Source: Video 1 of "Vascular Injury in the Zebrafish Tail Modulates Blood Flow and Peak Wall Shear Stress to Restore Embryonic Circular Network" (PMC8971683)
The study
The authors cut off the tail tip (about 100 µm) of zebrafish embryos at 3 days post fertilization, severing the loop that joins artery to vein in the tail, and study blood flow, wall shear stress, Notch signalling and vessel regeneration over the next 4 days.

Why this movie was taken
It is part of the description of blood flow after amputation. The printed label reads "Gata1:ds-red, 3 dpa, amputated" (dpa = days post amputation). Gata1:ds-red marks blood cells, shown in a yellow-orange colour scale; vessel walls are not shown in a separate colour. Single panel. Labels mark the dorsal aorta (DA), posterior cardinal vein (PCV), dorsal longitudinal anastomotic vessel (DLAV), a segmental artery (SeA) and a segmental vein (SeV); white arrows are printed on the frames. Before injury, blood runs from DA through SeAs to the DLAV, then through SeVs to the PCV. The frame interval and scale of this file are not stated; many frames are repeats. The position of the cut is not labelled.

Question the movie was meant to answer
How do blood cells move through the labelled tail vessels after amputation, and does flow differ between segmental vessels?

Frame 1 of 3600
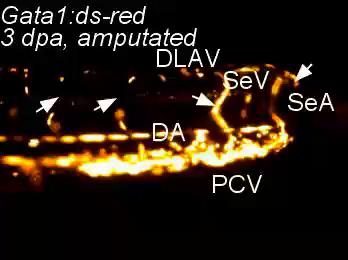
This is the trunk-and-tail circulation of a zebrafish larva about 6 days old, three days after the loop joining artery to vein was cut. Heartbeat-driven blood runs tailward in the dorsal aorta (DA). Some normally climbs segmental arteries to the DLAV and descends segmental veins to the cardinal vein (PCV), which returns it to the heart. Losing the terminal loop removes a low-resistance outlet, so the experiment asks which segmental vessels take the diverted blood. Gata1:ds-red reports only blood cells, so a dark vessel may still carry plasma or be closed.

Blood cells currently occupy the network unevenly. In the DA they form separated streaks, probably cells smeared by movement during exposure. Near the tail end, the labelled SeA and SeV and the DLAV between them hold nearly continuous cell columns, outlining a possible artery-to-vein detour. Closer to the head, two segmental vessels contain cells only near the aorta, with dark stretches above at the arrows, and the DLAV there holds scattered cells. The PCV region is saturated; caudal hematopoietic tissue, which houses gata1-positive cells at this age, probably adds to that signal. One frame cannot separate fast flow from packed, stalled cells; following frames must show direction and speed.

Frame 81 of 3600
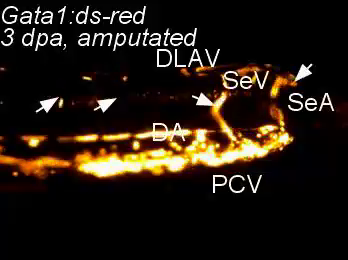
The segmental vessels share the blood unevenly, and cells can be followed well enough to show where it goes. Columns in the SeA near the tail end climb from the DA toward the DLAV, crossing the limb in roughly ten frames, while the SeV stays well filled and its cells move down from the DLAV toward the PCV. Both columns thin and refill within a few frames, so these are moving cells in a working detour. A middle vessel between them also carries short, intermittent trains.

At the very end of the aorta, cells also begin to creep below the foot of the SeA and round the tail tip into the ventral margin of the PCV. The terminal artery therefore keeps a slow, direct leak into the vein besides the detour.

Closer to the head, cells pass singly. In the vessel at the second arrow a rounded cell leaves the DLAV level, descends to the DA within about 65 frames and continues toward the PCV, so that vessel is a slow vein. Sparse cells could reflect low flow or plasma skimming, in which cells at a branch favour the faster path.

The DA alternates between long trains and gaps. Much of the clustered signal along the PCV holds its position, strengthening the case for resident hematopoietic cells, while cells stream headward beneath it.

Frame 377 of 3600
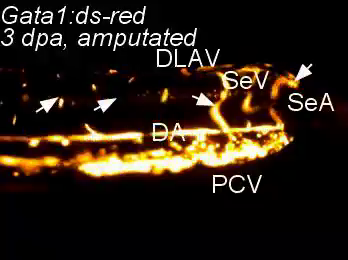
Arteries and veins now separate by speed and direction. The middle vessel, between the labelled SeA and SeV, continues to carry single cells and short trains that come and go, and a column at times rises from its root on the DA, so it is probably a second arterial feeder of the SeV. Another artery just headward of the SeV carries a short train that climbs from the DA in successive steps around frames 199–211. The SeV drains down past the DA into the PCV, and SeA columns keep climbing.

The vessel at the second arrow drains the other way and far more slowly: a rounded cell enters near frame 175, reaches the DA by about 230 and the PCV about 35 frames later. The vessel between the two arrows instead receives fast, oblique streaks from the DA, as an artery would. Cells are therefore sparse in both arteries and veins here, probably because of branch resistance and the way cells split at each branch.

At the tail tip, successive cells creep from the aortic end round into the ventral edge of the PCV. They move far more slowly than the SeA column beside them, so this direct passage is open but probably narrow, consistent with a remnant or regrowing piece of the severed loop.

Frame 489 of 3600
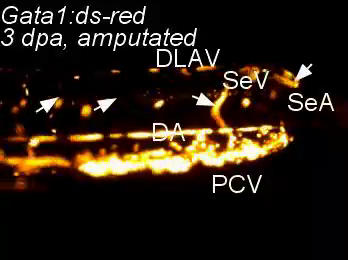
The tail-end detour is at its fullest so far, supplied by a well-filled aorta. SeA and SeV columns break briefly and refill within a few frames, and the thin lower SeA seen now is one such gap rather than a lasting shortage. Cells climb the SeA and descend the SeV in about ten frames each, so gaps in the two limbs cannot be matched as one train over longer stretches. The middle vessel still fills intermittently.

The direct passage at the tail tip keeps moving, with cells creeping round from the aortic end into the PCV margin.

Closer to the head, rounded cells enter the most headward vessel from the DLAV level and descend as separate cells, and the later ones slow sharply. Aortic trains pass continually beneath them, so that vein is slowed by its own resistance or crowding rather than by a stopped circulation. A dim, rounded cell also descends the vein at the second arrow, while fast streaks climb the artery between the arrows. A streak between the DA and PCV is part of this venous drainage. A bright spot under the DA stays put throughout, so it is probably a lodged or resident cell.

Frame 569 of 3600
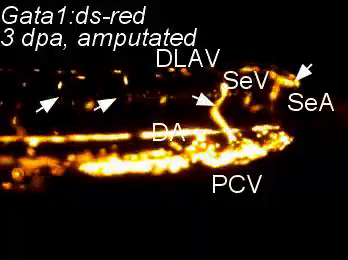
The tail-end detour carries cells steadily, with gaps lasting only a few frames. The SeA foot, lower limb and upper bend fill in quick turns as columns climb to the DLAV, and the SeV stays well filled down to the PCV. The middle vessel briefly carries a long column, then a few cells. These fast changes reflect the spacing of cells arriving from the DA rather than opening or closing of vessels.

At the tail tip, cells continue to creep through the direct passage from aorta to vein.

Closer to the head, the most headward vein has nearly stopped: several rounded cells hang in a row and edge toward the DA, although the aorta keeps pulsing past. Low driving pressure or a tight venous stretch could do this. The first-arrow vessel moves its cells downward several times faster, so neighbouring veins drain at different rates. In the vessel between the arrows, a cell appears at the DA wall and others sit higher in quick succession, as expected for arterial inflow. These vessels are all perfused but receive few cells.

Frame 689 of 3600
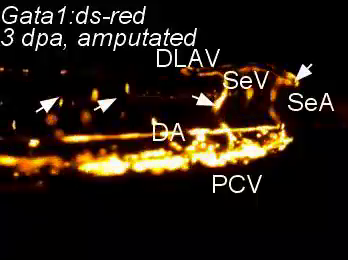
The SeA and SeV detour keeps carrying most of the cells entering the segmental vessels, and its position at the far end of the aorta may explain why. The DA train now runs unbroken to the foot of the SeA, its last dorsal branch, so most cells reaching that end are steered into it. Some are not: a stream creeps from the aortic end below the SeA foot, round the tail tip and into the ventral PCV. This direct artery-to-vein passage is open, but it moves cells so slowly that the detour remains the main outlet. The SeV breaks and refills within a few frames, and the middle vessel still alternates between short trains and single cells.

Closer to the head, the slow cells in the most headward vein finally reach the DA level and pass toward the PCV. Cells beside the first arrow also move downward, so that vessel is a vein, whereas the vessel between the arrows carries streaks up from the DA. Some cells look sharp and others rounded and dim, probably because left and right vessels lie at different depths. The spot beneath the DA stays fixed. The headward DA is now empty behind the train, a momentary gap in cell supply.

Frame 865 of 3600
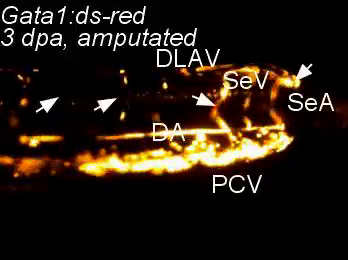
The tail-end detour keeps running. The SeA fills and thins from frame to frame while the SeV stays nearly full, and at times its column runs into the PCV region. SeA filling follows the aortic end closely, whereas the SeV hardly mirrors the SeA. The SeV probably pools cells from the SeA, the middle vessel and the DLAV, and may hold them more densely, which would smooth its supply.

Cells still creep through the direct passage at the tail tip.

Closer to the head, the most headward vein refills and slows again. Rounded cells enter it in sequence from about frame 750, descend to mid-height and hang there, one behind another. Aortic trains keep passing, so the slowing is local to this vein or to its outlet. The vessel beside the first arrow passed descending cells earlier and is empty now; as a vein it depends on cells arriving from the DLAV, so a full aorta beneath it need not fill it. The artery between the arrows still takes fast streaks from the DA. The headward PCV alternates between filled and broken, consistent with circulating venous return, beside the persistent, probably hematopoietic, clusters.

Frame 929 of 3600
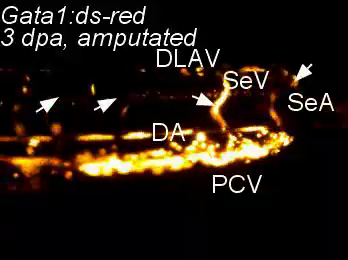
The most headward segmental vessel clearly drains downward. Rounded cells move stepwise toward the DA along the same bent path, hanging at mid-height and then speeding up. The leader passes beside the fixed spot under the DA, and cells appear in turn between that spot and the PCV, completing the drainage route. The pause spans many aortic trains, so it is not simply the heartbeat; resistance in this vein or intermittent release at its outlet is more likely.

Sharp streaks repeatedly leave the DA obliquely in the vessel between the two arrows, as expected of fast arterial entry. The vessel at the first arrow carries single cells again.

The SeA thins briefly as the aortic train breaks up, the DLAV is patchy and the middle vessel is momentarily empty, while the SeV stays packed.

At the tail tip, the direct passage changes state. Cells that had been creeping round from aorta to vein shift once more and then stop near frame 915, leaving a still row of cells. A cell has probably wedged in this narrow channel; the SeA beside it keeps filling, so the stop is local.

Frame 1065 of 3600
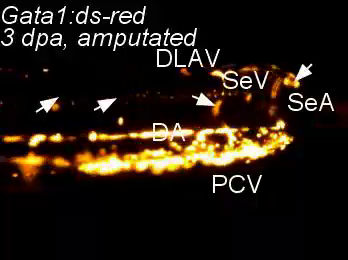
The direct passage at the tail tip stays blocked for most of this interval. Cells there hold still until about frame 1057 and then move again, while the SeA next to them keeps filling and clearing, so the arrest is confined to that channel. With this leak shut, the detour is the only visible outlet at the tail end.

The detour still runs. The SeV is momentarily thin, with a short cluster at its bend, but such gaps close within a few frames and are not tied to a fixed delay after the SeA. The middle vessel carries fewer cells than before.

Closer to the head, rounded cells finish descending the most headward vein into the PCV, and one or two cells at a time pass beside the first arrow. A new bright, rounded cell has settled at the DA since about frame 960, at the foot of the artery between the arrows. It stays while aortic trains change around it, so it has probably caught on the wall or at the branch mouth without blocking the aorta. The far DA briefly holds separate cells instead of a train, probably from sparse delivery.

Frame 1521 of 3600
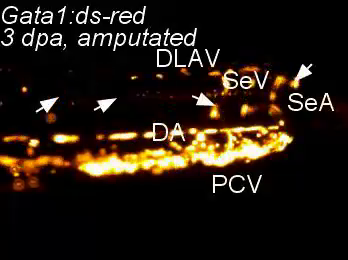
The cell caught at the DA lets go. It sits at the foot of the artery between the arrows until about frame 1190 and then disappears, so the arrest was temporary and the aorta stayed open throughout. Oblique streaks continue to enter that artery.

The detour carries somewhat fewer cells than before. The SeA and SeV still refill within a few frames, cells climb the SeA and descend the SeV, and the separate clusters seen now are a brief gap. A sparser aortic stream probably explains the change.

The direct passage at the tail tip moves only in bursts. Cells advance after the earlier stop, stand still, creep again around frames 1330–1440, and shift once more near 1505. Repeated wedging and release of cells in a tight channel would look like this.

Closer to the head, drainage is sparse but readable. A rounded cell descends the vein at the second arrow from about frame 1125 to the PCV by 1250. From about frame 1305 a sharp cell steps down beside the first arrow, so sharp as well as rounded cells drain there. The most headward vein carries only a few cells. The spot under the DA persists beside the venous route without blocking it.

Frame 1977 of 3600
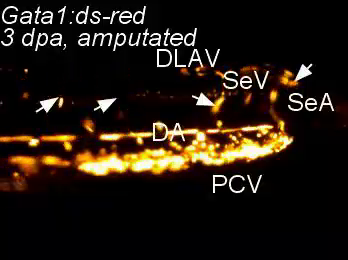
The two arrowed vessels show slow venous drainage, in contrast to the detour. In the vein at the second arrow, a rounded cell enters near frame 1530, nearly halts at mid-height, and takes about 190 frames to reach the DA. A second, entering about 110 frames later, catches up much of that gap before both pass to the PCV. Faster cells appear in the same place, probably in the opposite side's vessel. Beside the first arrow, sharp cells step down repeatedly and rounded ones descend almost over them, so overlapping left and right vessels both appear to drain. Cells between DA and PCV tailward of the fixed spot continue this route. The most headward vein is nearly empty after two cells pass around frames 1510–1570.

At the tail end, SeA cells climb and SeV cells descend in about ten frames each, with the SeV remaining much fuller than the SeA. The thinner columns now reflect brief gaps.

The direct passage at the tail tip is mostly still, then creeps again after about frame 1800, so its contribution to outflow is small and intermittent.

All these vessels are open, yet the headward ones pass cells singly or in short trains even beside a well-filled DA.

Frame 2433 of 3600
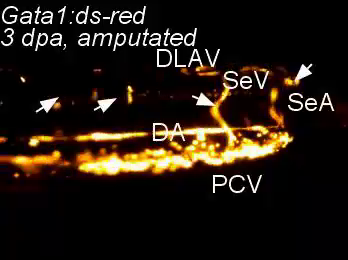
The segmental network keeps its division: fast climbing in the arteries, slower draining in the arrowed veins, and most cells in the terminal detour. The SeV carries cells from the DLAV down to the PCV in about ten frames, so its column breaks and refills many times over this interval. The SeA fills and thins with the aortic stream, while the middle vessel passes few cells. The DA breaks into short pieces without emptying the SeV for long, which probably pools cells from several feeders.

Beside the first arrow, sharp and rounded cells step down in turn, cross the DA level and reach the upper edge of the PCV; one cell waits at that junction for over a hundred frames before the route clears. A sharp streak leaves the DA in the neighbouring artery. A new slow train is entering the top of the vein at the second arrow.

From about frame 2260 a small bright spot remains at the DA, close to the foot of the artery between the arrows and near where an earlier cell had caught. Trains continue past it.

The direct passage at the tail tip moves in rare steps, the last near frame 2287, so it is now nearly stagnant.

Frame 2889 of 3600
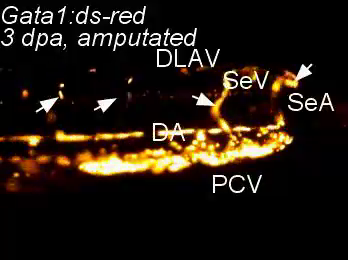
The vessel at the first arrow drains downward, including its sharp cells. Single cells descend through it repeatedly, and the sharp cells now above the arrow are entering from the DLAV side and moving toward the DA. The cell bulging from the upper DA wall beneath them need not be arterial inflow. Dimmer, rounded cells lower down follow a parallel path at another depth, also toward the PCV.

At the second arrow, one rounded cell takes about 240 frames to descend to the DA and then passes to the PCV by about frame 2600, among the slowest transits seen. Several rounded cells descend the most headward vein more quickly, so that route has reopened to traffic. The artery between the arrows still carries streaks upward, but they advance less per frame than early in the movie.

The tail-end detour continues with brief gaps; both limbs hold fewer cells on average than early in the movie, and the middle vessel carries only occasional cells. The direct passage at the tail tip stays stagnant apart from one shift near frame 2737. The small spot at the DA beside the artery's foot persists. The headward PCV breaks into clusters, so venous return is also uneven.

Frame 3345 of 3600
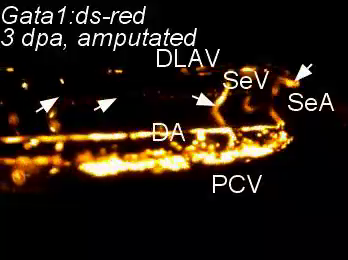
The two arrowed veins are at their most active. Beside the first arrow, sharp cells enter from the DLAV level one after another and step down, and rounded cells on the parallel path continue across the DA level toward the PCV. The recurring sharp cell is therefore a succession of slow, descending cells rather than one cell moving back and forth. At the second arrow, three rounded cells descend in turn, starting near frames 2890, 3050 and 3260; the second takes about 150 frames to reach the DA.

The most headward site holds both directions. Rounded cells descend there, while around frames 3150–3250 sharp cells step upward along a thinner path, so an artery probably overlaps the vein at another depth.

In the detour, columns climb the SeA and drain through the SeV, with brief gaps and refilling. The climb covers less of the SeA per frame than early in the movie, and cells in other arteries have slowed too, suggesting a general fall in flow. The middle vessel carries a short curved train.

The direct passage at the tail tip remains nearly still, with isolated shifts near frames 2965 and 3163. The small spot beside the artery's foot stays at the DA.

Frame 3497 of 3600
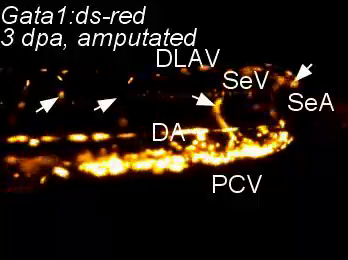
The SeV continues to drain into the PCV, with gaps that open and close within a few frames; now cells run from the bend into the PCV region while the upper limb is sparse. The SeA keeps climbing, though its column is thinner than early in the movie. The middle vessel briefly holds cells at its DA root, supporting an arterial feeder, and is now empty.

Closer to the head, two sharp cells stand in line at the first arrow after this stretch was briefly empty. They are successive cells moving down, as in earlier passages through this vein. The most headward vein carries frequent descending cells, overlapped by a few sharp ones stepping up in a neighbouring artery. At the second arrow, a rounded cell enters near frame 3390 and slows at mid-height, so drainage there remains much slower than in the SeV.

The direct passage at the tail tip barely moves, and the small spot on the DA persists. The DA is again broken into short trains and the headward PCV has thinned, so cell delivery and return both remain uneven, while the detour still carries most of the segmental traffic.

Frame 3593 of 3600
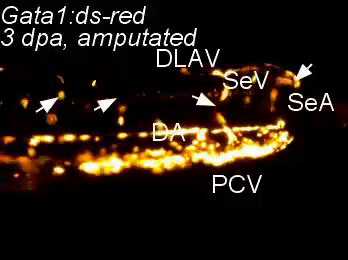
The tail-end detour still carries most segmental cells: columns climb the SeA, cross the DLAV and descend the SeV, which is now split into an upper cluster and a lower group reaching the PCV. These arrangements last only a few frames. The SeA holds fewer cells than in most of the movie, and the middle vessel carries only isolated ones.

Closer to the head, rounded cells below the first arrow descend to the DA level, and the sharp cells above them move down too, so this is a vein. At the second arrow, the slow rounded cell reaches the DA and goes on to the PCV, while another has begun its descent. The small spot at the DA and the older spot beneath it remain.

Over the whole movie, blood leaves the aortic end by two routes: the fast SeA–DLAV–SeV detour, and a direct passage round the tail tip that creeps at first and is nearly stagnant now. The headward vessels are open but sparse, with fast upward arteries alternating with slower veins. Cells in the SeA and other arteries cover less distance per frame than at the start, so flow has probably declined. Without a scale or known interval, absolute speed cannot be measured here.

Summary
Three days after the tail loop was cut, aortic blood reaches the end of the tail and returns mainly through a segmental detour: up the SeA, along the DLAV, down the SeV and into the PCV. Gata1:ds-red shows blood cells only, so an empty-looking vessel may still carry plasma. Cells cross the SeA, or descend from the DLAV through the SeV, in about ten frames, and gaps in either column close within a few frames. A middle vessel, probably an artery, adds short trains from frame 1 onward. A second, slow route runs directly from the aortic end round the tail tip into the ventral PCV. Cells creep through it until about frame 915, stop until about 1057, move in bursts, and are nearly stagnant after about frame 2290. Closer to the head, arteries take fast streaks from the DA, while the veins, including both headward arrowed vessels, drain single cells slowly; some take 150–240 frames to descend. Over the movie the SeA holds fewer cells and cells in the SeA and other arteries advance less per frame, so flow probably declines.

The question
The movie answers both parts. Direction can be followed from frame to frame: tailward in the DA, up the SeA, down the SeV, down the vessels at both headward arrows, up the artery between them, and headward in the PCV. Flow clearly differs between segments. Across the movie, cells occupy about half of the SeA's lower limb and four-fifths of the SeV, but only about a tenth of each vessel closer to the head. SeA filling follows the aortic end closely, whereas the SeV hardly mirrors the SeA, probably because it pools several feeders. This movie has no uninjured control. In the companion movie of an uninjured 6 dpf fish, the end loop is open and the segmental vessels are filled far more evenly, which fits a redistribution after amputation; that is one fish with a brighter display. In intact embryonic trunks, red cells are shared almost evenly among fine vessels (PMC5747476). Cell traffic is not plasma flow, and without a known interval or scale, absolute speed and shear stress cannot be measured.

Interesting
First, the direct passage at the tail tip creeps and then stalls while the SeA beside it keeps flowing. It could be a remnant or a regrowing part of the severed loop, narrow enough for cells to wedge. I am confident of the slowing, but not of its cause. An endothelial reporter with a plasma tracer would show whether the lumen stays open.

Second, cells arrest near the foot of the artery between the headward arrows. A bright, rounded cell stays from about frame 960 to 1190 and leaves; a smaller spot stays from about 2260 to the end. Another spot under the headward DA persists throughout. Adhesion or trapping at a branch mouth is possible. Confidence is high for the persistence and low for the mechanism; high-resolution tracking with a wall marker would test it.

Third, clusters along the PCV kept their positions while cells streamed headward along its ventral edge (frames 1–3593). They are probably gata1-positive cells in caudal hematopoietic tissue, though trapped blood in the cut-off end of the vein is possible. Confidence is moderate; photoconverting the clusters and co-imaging niche vessels and progenitor markers would test it.

